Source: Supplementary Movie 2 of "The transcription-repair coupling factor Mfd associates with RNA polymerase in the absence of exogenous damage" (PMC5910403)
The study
The authors use single-molecule fluorescence imaging in live Escherichia coli (MG1655) to study how the transcription-repair coupling factor Mfd interacts with RNA polymerase and DNA.

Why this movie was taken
It shows a mutant, Mfd(L499R), known from earlier work to be deficient in interacting with the RNA polymerase β subunit while keeping DNA binding, nucleotide binding and ATP hydrolysis. The mutant, fused to the yellow fluorescent protein YPet, is expressed from a low-copy plasmid under the native mfd promoter in cells lacking chromosomal mfd (strain HH296). Cells were grown at 30 °C in rich defined medium in a flow cell; no drug treatment is mentioned for this movie. Single grey-scale channel, continuous 514-nm illumination; brightness reports YPet, and also depends on its photobleaching and possible reactivation. Yellow lines are cell outlines. Collected at 10 frames per second; the printed clock runs from 0 to 29,900 ms. Scale bar 2 µm.

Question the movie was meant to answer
How is the mutant protein distributed in the cells, and does it form localized spots, and if so for how long?

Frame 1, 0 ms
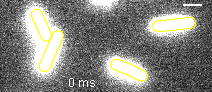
These E. coli cells carry Mfd, the translocase that couples transcription to DNA repair, only in a mutant form that should be unable to grip its usual partner. Normally, Mfd's RNA polymerase-interacting domain binds the β subunit of a stalled polymerase. Its ATP-driven motor then pulls on the DNA upstream, pushing the polymerase forward or off the template, and at lesions Mfd recruits UvrA to begin excision repair. The L499R change weakens the β contact but spares the ability to bind DNA and hydrolyse ATP. However, free Mfd is autoinhibited: its C-terminal domain folds back on the UvrB-like module and represses DNA binding and motor activity until polymerase is engaged [PMC7864632, PMC9177983]. So the experiment asks whether, without polymerase, Mfd holds DNA for any length of time. A molecule held on the slow-moving nucleoid should stay put long enough to form a spot. A free one should blur into haze, since an E. coli fusion of similar size diffuses at about 4–6 µm²/s, roughly a micrometre in 100 ms [PMC9810338].

At the start of illumination, Mfd(L499R)-YPet is abundant in all four outlined cells, including the two touching ones, and in a fifth at the field's edge. The signal saturates the display and spills past the outlines, so this frame cannot tell diffuse protein from bound, and the glow does not mean protein outside the cells. Continuous 514-nm light should bleach much of the YPet, probably leaving few enough emitters for any long-lived spot to show.

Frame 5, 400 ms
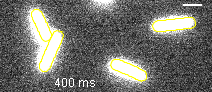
The cells are losing emitting YPet, but probably not Mfd(L499R) itself. Within 400 ms the glow around all five cells shrinks together, most sharply in the first 100 ms. Proteolysis or dilution by growth takes minutes, so the likely cause is 514-nm light bleaching the chromophores or driving them into dark states that can recover. The Mfd part of each fusion presumably stays intact and keeps whatever DNA-binding and ATPase activity autoinhibition allows it, only unseen. Fading cellular autofluorescence may add a little.

Enough emitters remain to saturate nearly all of each cell, so bound and diffusing mutant still cannot be separated. The first dim pixels inside the outlines appear at one pole of the isolated upper cell and at the upper pole of the lower touching cell. This need not mean Mfd avoids those poles, because the remaining glow lies off-centre from the outlines, suggesting a slight misalignment.

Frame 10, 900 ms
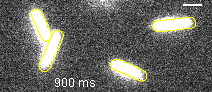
The emitting pool of Mfd(L499R)-YPet keeps shrinking in every cell, more gradually than in the first 100 ms, as expected if bleaching or dark-state entry has already removed many emitters. The cell at the field's edge has nearly fallen out of saturation. In the isolated cells one pole dims, and the lower touching cell dims at both poles and along one flank.

Polar dimming is what DNA-bound Mfd would give, since the nucleoid usually leaves the poles empty. Freely diffusing protein could look the same, because the tapering caps hold less cytoplasm, and dim rims mostly facing the same way strengthen the case for outline misalignment. The saturated cell bodies could still hide bound molecules, and no separate spot is visible.

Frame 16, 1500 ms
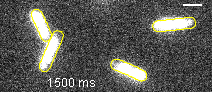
Mfd(L499R)-YPet appears to be moving within the lower isolated cell while the emitting pool keeps shrinking. The pole that was dim at 900 ms refills within about 200 ms, and the opposite pole then dims and stays dim through 1500 ms. Bleaching alone cannot brighten a pole, so molecules probably diffused there, although YPet returning from dark states could contribute. With fewer emitters, chance unevenness along the cell becomes visible, and display clipping exaggerates it.

The lower touching cell's upper pole also darkens, mainly after 1200 ms, whereas its lower pole dims and partly recovers. The cell at the field's edge has faded almost into background.

One correction: the lower isolated cell's first dim pole was transient, so neither a fixed outline offset nor stable nucleoid exclusion explains it, though an offset may still explain the dim flanks. The broad saturated bodies are not discrete spots, and bound mutant could still be hidden within them.

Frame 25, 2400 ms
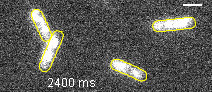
Mfd(L499R) molecules now look mobile in most cells, as bleaching leaves few enough emitters for their uneven distribution to show. In the lower touching cell, the upper and middle parts dim from 1800 ms. A bright patch about a cell width long occupies the lower end at 2000, 2100 and 2200 ms, but by 2400 ms the signal fills mid-cell and the upper half while that end fades.

The patch is the first hint of local retention, perhaps brief DNA binding, but it is broader than a point source and clipping could enlarge it. A few slow molecules lingering near the pole would look similar. The rebound across the cell after 2200 ms probably combines diffusion with YPet leaving dark states.

The upper touching cell loses most of its saturation only after 2100 ms. The lower isolated cell's brighter end switches from right to left, and by 2400 ms it splits into two broad lobes, so its polar dimming was not stable nucleoid exclusion. The upper isolated cell behaves differently: its right tip brightens only partly at 2200–2300 ms and is dim again by 2400 ms. That lasting dimness could come from an outline lying slightly beyond the cell, less cytoplasm in the cap, or some preference for the nucleoid.

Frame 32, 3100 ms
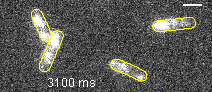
Mfd(L499R) keeps redistributing along the cells, and so few YPet emitters remain that each cell's pattern probably reflects a handful of molecules. In the upper isolated cell the signal fills the cell at 2500 ms, then the right end dims by 2800 ms and the bright zone narrows to the left third by 3100 ms. Its mid-cell and right half are now dim. This zone is over a micrometre long, so it is not a single point source. Slow diffusion beside a closed pole can hold an imbalance for about half a second without DNA binding, although brief binding may add to it.

The lower touching cell's bright mass shifts from upper-mid to mid-cell and back to the upper end, which weakens the case for lasting retention suggested by its earlier patch. In the lower isolated cell, a compact bright spot near the left pole at 3000 ms is gone at 3100 ms, when a small one appears at the opposite pole. One molecule is unlikely to cross that far in 100 ms, so these are probably different emitters, perhaps momentarily slow or newly reactivated.

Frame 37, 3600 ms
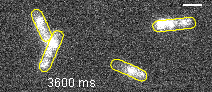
Mfd(L499R) still shifts along the cells between frames, and the return of dark YPet now looks more likely. The lower isolated cell fades to a faint, nearly even haze by 3500 ms, then brightens strongly from mid-cell toward its right end by 3600 ms. Diffusion along the cell only redistributes emitters, so this jump probably reflects YPet reactivating, although molecules moving into better focus or illumination could contribute.

In the upper isolated cell, the left-end zone persists through 3400 ms while the right half refills from 3300 ms. Three compact patches at 3500 ms merge into a broad left-sided mass by 3600 ms, so any slowing there is brief. The lower touching cell keeps a bright upper-middle patch from 3400 to 3600 ms, compatible with brief DNA binding, but its changing extent fits slow diffusion equally well.

One refinement: the lower isolated cell's right-pole signal weakens at 3200 ms, strengthens at 3300 ms and is lost by 3400 ms, so it may represent successive emitters rather than one bound molecule.

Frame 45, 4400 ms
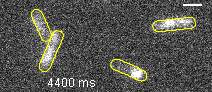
Mfd(L499R)-YPet is down to so few emitters that signal now disappears abruptly, although the molecules still change position. In the upper touching cell, a mid-cell mass holds through 4000 ms. At 4100 ms only a compact patch remains bright, at the end next to its neighbour, and by 4300 ms just a faint haze is left. Losing so much in 300 ms suggests that the last few emitters bleached or went dark, not that DNA released Mfd. The patch lies over a micrometre from the earlier mass, so it may be a different emitter.

The lower touching cell's upper patch lasts to about 4000 ms, longer than I could say before, so brief DNA binding remains possible. However, it changes shape, and mid-cell is brightest at 4100 ms before the cell fades.

In the lower isolated cell, signal moves to the right pole by 4100 ms, spreads and weakens by 4300 ms, then forms a patch about a cell width across at 4400 ms. This favours slow or repeatedly reactivated emitters over one stably bound molecule.

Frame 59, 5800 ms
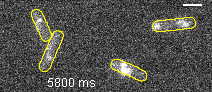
Mfd(L499R)-YPet is now flickering back as well as fading, the clearest sign yet that some dark YPet recovers. The upper touching cell, only a faint haze at 4400 ms, is saturated through much of its upper half by 4600 ms. Diffusion cannot add emitters to a closed cell, and new synthesis and YPet maturation would take minutes. The lower isolated cell similarly fades to haze by 5300 ms, then brightens left of mid-cell at 5800 ms.

The mutant also keeps moving. In the upper touching cell, signal spreads to the end beside its neighbour by 4900 ms, then dims and favours the far end by 5600 ms. The lower isolated cell's right-end patch stays put from 4400 to 4600 ms, then spreads, so any DNA binding is probably brief. In the other two cells, patches change place within 200–300 ms, fitting diffusion plus emitter turnover.

One correction: the upper touching cell's fade by 4300 ms was at least partly reversible darkening, not loss of its last emitters.

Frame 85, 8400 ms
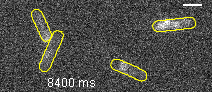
Mfd(L499R) keeps roaming the length of the cell, with no lasting hold at any site. In the upper isolated cell, the brightest signal shifts from both ends to the right half by 6200 ms, through mid-cell to left of centre by 7100 ms, then to the right end by 7500 ms. A compact mid-cell mass at 8000 ms has given way by 8400 ms to broad signal in the left half. Diffusion of a few emitters, some replaced by others returning from dark states, would explain both this wandering and the cell's sustained brightness.

The other cells end the interval dimmer, but they get there through bursts rather than a steady fade, so YPet is recovering as well as bleaching. The upper touching cell flares at 6400–7100 ms and again at 7600–7900 ms, mostly in its far half. The lower isolated cell is brightest at 5900–6400 ms, when its signal spreads over much of the left and middle of the cell. Later, a patch there stays within a few tenths of a micrometre from 7300 to 7600 ms, then slides to the left pole by 7900 ms and disperses. That pause could be a brief DNA contact followed by release, but slow diffusion or successive emitters fit as well. The lower touching cell stays mostly faint, with a short burst near 7000 ms.

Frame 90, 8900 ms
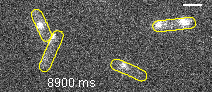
A molecule of Mfd(L499R)-YPet, or at most a few, has probably reactivated in the upper touching cell, giving the clearest view yet of how the mutant moves. From haze at 8400 ms, a small spot appears near the far pole at 8500 ms, brightens by 8600 ms, and wanders to a compact mass at mid-cell by 8900 ms. If it is one emitter, it shifts by roughly half a micrometre per frame, back and forth, with no pause. Chromosomal DNA usually moves far less in 100 ms, so this fits slow diffusion better than DNA binding.

In the lower isolated cell, signal stays left of mid-cell throughout, drifting within about 0.6 µm and loosening at 8600 ms before tightening again at 8800 ms. Brief DNA contacts could slow it, but it is not fixed. The upper isolated cell's signal shifts from the left to right of centre by 8700 ms, then forms two broad patches near opposite ends, implying several emitters. The lower touching cell gains a small patch beside its neighbour only at 8900 ms.

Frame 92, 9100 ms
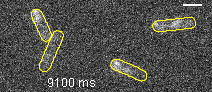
Mfd(L499R) again fails to stay anywhere for more than a frame or two, and the upper isolated cell abruptly loses emitters. Its two bright, broad patches collapse within 100 ms to three small, weak ones, then to haze with a faint mid-cell mass at 9100 ms. Release from DNA would only spread the light, so a drop this large probably means that several YPet bleached or went dark together, although blurring by diffusion may exaggerate it.

In the upper touching cell, the mid-cell mass is replaced at 9000 ms by a compact spot at the far pole, about 1.4 µm away, which loosens along that half by 9100 ms. This is either one fast-moving molecule or a different emitter, so the steady half-micrometre steps I described earlier do not continue.

The lower isolated cell's patch leaves its confined zone, with signal reaching the left pole, roughly 1 µm away, which weakens its case for DNA binding. The lower touching cell's small patch lasts one frame.

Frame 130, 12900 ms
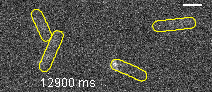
Mfd(L499R)-YPet now appears in bursts separated by near-darkness, as expected when most emitters are bleached or dark and a few recover. The lower touching cell goes from haze at 9300 ms to bright by 9700 ms, and its signal settles toward the lower end by 11,000 ms. After a dim gap, a compact spot returns at the lower pole at 11,600–11,800 ms, then drifts inward about a quarter of a micrometre per frame and is gone by 12,100 ms, which looks like slow motion beside the pole. The upper touching cell flares at its far end at 11,100–11,400 ms and shows a compact mid-cell spot at 11,600 ms. Patches at both ends at 12,300 ms imply at least two emitters or one replaced by another.

In the upper isolated cell, signal favours the right third from about 9500 to 11,100 ms without being held at one site. A compact spot stays within about 0.1 µm at 10,400 and 10,500 ms, is lost at 10,600 ms, shifts by over half a micrometre between 10,700 and 10,800 ms, and is near its first place again at 11,000 and 11,100 ms. Brief DNA contacts of a frame or two are possible, but wandering molecules and emitter turnover fit better than one attachment.

By 12,900 ms, only the lower isolated cell shows a clear spot. It has sat at the left pole, where the nucleoid is usually sparse, for two frames.

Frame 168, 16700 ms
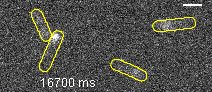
Mfd(L499R) still roams whole cells rather than settling, and scattered YPet bursts keep revealing it. The lower touching cell gives the largest burst. Signal appears in its upper quarter at 13,100 ms, becomes very bright by 13,200–13,400 ms, and stays in that end until 13,800 ms while shifting several tenths of a micrometre per frame. It then lies near mid-cell at 13,900–14,100 ms and closer to the upper end at 14,200–14,300 ms. After a dark frame, a patch at the border with its neighbour at 14,500 ms gives way to a compact spot at the lower pole at 14,600 ms, about 3 µm away. One molecule is unlikely to go that far in 100 ms, so at least two emitters are involved. After more bursts in the lower half and near-darkness from 15,400 ms, a bright compact patch appears at the upper pole at 16,700 ms, probably YPet leaving a dark state.

In the lower isolated cell, the left-pole spot is gone by 13,100 ms. Signal then keeps to the right third from 14,100 to 15,200 ms, wandering over about 0.7 µm along the cell and brightening midway. It is local but not fixed, so slow diffusion beside the closed end, with added emitters, fits better than attachment to one DNA site.

The upper touching cell flares from 13,500 to 14,100 ms, its signal running from the half nearer its neighbour to the far half. The upper isolated cell shows only brief or broad signal, with a compact right-end spot lasting one frame at 15,100 ms.

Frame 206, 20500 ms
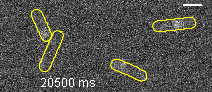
One Mfd(L499R)-YPet molecule probably stops on DNA for about half a second, the best case for binding so far. In the lower touching cell, the patch at the upper pole at 16,700 ms wanders through 17,000 ms and then locks in place about 1.1 µm from the pole. Over the five frames from 17,100 to 17,500 ms it varies by only about 0.03 µm, with fairly steady brightness. At 17,600 ms it dims and loosens, and by 17,700 ms it is lost. Diffusing molecules in this movie typically shift several tenths of a micrometre per frame, so chance alone should almost never give this. The loosening before loss suggests release, although YPet going dark could end the spot too. What held it is not shown: undamaged DNA, a lesion, or residual polymerase contact are all possible.

In the upper touching cell, a burst in the far third at 18,900–19,300 ms is followed by a compact spot at the opposite end at 19,400–19,700 ms, about 1.5 µm away, then darkness. Either one molecule crossed quickly and slowed for three or four frames, or a second emitter replaced the first. Faint signal returns at that end at 20,400–20,600 ms.

In the isolated cells, short bursts keep switching ends, as expected for mobile mutant with few emitters; the lower one goes from its right third at 18,400 ms to its left pole at 18,700 ms.

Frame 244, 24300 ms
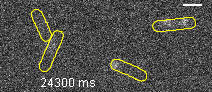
Mfd(L499R)-YPet is emitting mainly in the two isolated cells, where it lingers in one half or third of the cell but keeps moving within it. In the upper isolated cell, signal recurs near or just right of mid-cell between 20,500 and 21,800 ms. It is not one held molecule: it vanishes at 20,700 ms, doubles at 20,900 ms, shifts rightward by 21,500 ms, and leaves only a left-pole spot by 21,700 ms. Bright spots then alternate between the left pole and a site about 0.9 µm inward from 22,000 to 22,500 ms. A compact spot near mid-cell from 23,500 to 23,700 ms, and again at 23,900–24,100 ms, stays within a few tenths of a micrometre, so brief DNA contacts are possible there.

The lower isolated cell has its longest active spell in this half of the recording. Signal fills the left end at 21,000–21,300 ms, and at 21,300 ms a second spot in the right third shows at least two emitters. It occupies the left third again at 21,900–22,700 ms and at 23,200–23,700 ms, ending near the pole. The spots move by up to half a micrometre between frames, so repeated weak contacts or slow diffusion fit better than a single attachment.

The upper touching cell lights only at 23,700–23,800 ms, and the lower touching cell is dark throughout. Nothing here repeats the half-second stop seen at 17,100–17,500 ms.

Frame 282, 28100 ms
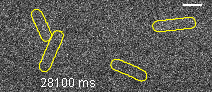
Mfd(L499R)-YPet still surfaces only as short bursts, and by 28,100 ms every cell is close to haze, so few YPet emit while the mutant itself presumably remains. The strongest bursts come from the lower touching cell after eight dark seconds. A compact spot below mid-cell lasts a single frame at 25,500 ms. At 26,500 ms another appears in the lower third, and over the next 0.8 s signal shifts to mid-cell and back to the lower end, ranging over about 1.1 µm, before vanishing at 27,400 ms. Reactivated YPet explains the return. The back-and-forth path fits a diffusing molecule, and diffuse signal in the upper half at 27,200–27,300 ms adds at least one more emitter.

In the upper isolated cell, signal goes from left of centre at 24,900–25,100 ms to the right third by 25,400–25,600 ms, then almost vanishes. Patches in the right third from 26,300 to 27,000 ms move by a few tenths of a micrometre per frame and disperse toward mid-cell by 27,200 ms, so they were not held.

The lower isolated cell loses its left-pole signal by 24,400 ms. A spot at that pole at 27,100 ms is followed by signal left of mid-cell, right of mid-cell by 27,600 ms and in the right third at 27,900 ms. One molecule crossing about 3 µm in 0.8 s would fit free diffusion; successive emitters would too. The upper touching cell shows a far-pole spot at 26,500–26,600 ms and brightens broadly at 27,100–27,500 ms.

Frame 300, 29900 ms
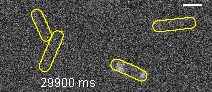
The lower isolated cell regains several emitting Mfd(L499R)-YPet molecules late in the recording, and they too keep moving. Weak signal lies right of mid-cell at 28,400 ms, in the left third at 28,700 ms and toward the right end at 29,000 ms. A faint patch just left of mid-cell at 29,300 ms shifts toward mid-cell at 29,400 ms, is absent at 29,500 ms, and is replaced at 29,600 ms by two patches in the left half. So similar positions at 29,300 and 29,600 ms do not mean one molecule stayed there; reactivated YPet is more likely. A single bright spot in the left third at 29,700 ms then loosens, and by 29,900 ms signals lie in the left third and at the right pole, about 2.5 µm apart, implying at least two emitters.

The upper isolated cell flares in its left half at 29,500–29,700 ms, moving about 0.9 µm between the first two frames, and is haze again by 29,800 ms. The touching cells stay near background.

Overall, the mutant mostly roams the cell and its spots are fleeting. The half-second stop in the lower touching cell at 17,100–17,500 ms is the one clear sign of attachment, so binding happens but is brief or rare.

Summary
Mfd normally grips the β subunit of a stalled RNA polymerase, then uses its ATP-driven motor on DNA to rescue or remove the polymerase and recruit repair factors. The L499R mutant should lack that grip, and free Mfd is autoinhibited, with DNA binding repressed until polymerase is engaged [PMC7864632, PMC9177983]. At 0 ms, Mfd(L499R)-YPet saturates every cell. The emitting pool then falls steeply, mostly by bleaching and dark-state entry rather than protein loss, and by 2400 ms uneven, shifting distributions emerge. From about 3 s to 9 s, signal moves along the cells within a few frames, as expected for diffusing protein with few emitters. Rebrightening, such as the upper touching cell between 4400 and 4600 ms, probably reflects YPet leaving dark states. After about 9 s, short bursts alternate with near-darkness, and spots typically shift by about 0.4 µm per frame. One spot stands apart: in the lower touching cell it holds still from 17,100 to 17,500 ms, then loosens and is lost. At 29,900 ms only the lower isolated cell has clear signal, at two separate sites.

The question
Mfd(L499R) is spread through the cells and mostly mobile, and its localized spots are transient. After 9 s, nearly all clear spots stay at one place for only one or two frames (roughly 0.1–0.2 s), and a few linger for three or four. The longest firm hold is five frames, about 0.5 s, in the lower touching cell at 17,100–17,500 ms. Repeated signals in the upper isolated cell at 10,400–11,000 and 20,500–21,800 ms are interrupted and moving, so they are not long holds. In the paper's companion movie of wild-type Mfd-YPet, spots stay within about 0.25 µm for up to 1.2 s and shift by a median of 0.12 µm per frame. The wild-type sample is small and that protein is made from the chromosome, so the comparison is qualitative. Other work puts the wild-type bound lifetime near 18 s [PMC7083905]. Early saturation hides bound molecules here, and bleaching and reactivation prevent true lifetimes being read directly.

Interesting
First, the half-second stop suggests that Mfd can occasionally hold DNA despite losing most of its polymerase grip. I am fairly confident that the molecule was immobile, but not of what held it: escape from autoinhibition, a lesion, or residual polymerase contact. Counting such stops after rifampicin, and with an added DNA-binding mutation, would separate these.

Second, the visible spots move more slowly than a free protein of this size. Their steps correspond to roughly 1 µm²/s, against 4–6 µm²/s for a similar-sized fusion [PMC9810338]. Repeated very brief DNA contacts could explain this, but faster molecules blur out of view, which biases the estimate low, so my confidence is low. Stroboscopic tracking would test it.

Third, signal often lingers for about a second in one end of a cell while still moving within it, as in the lower isolated cell at 14,100–15,200 and 23,200–23,700 ms. It could be slow diffusion against a closed pole, weak contacts with one nucleoid lobe, or several emitters. I am unsure which. Co-imaging HU and comparing the confinement with an inert protein of the same size would tell.

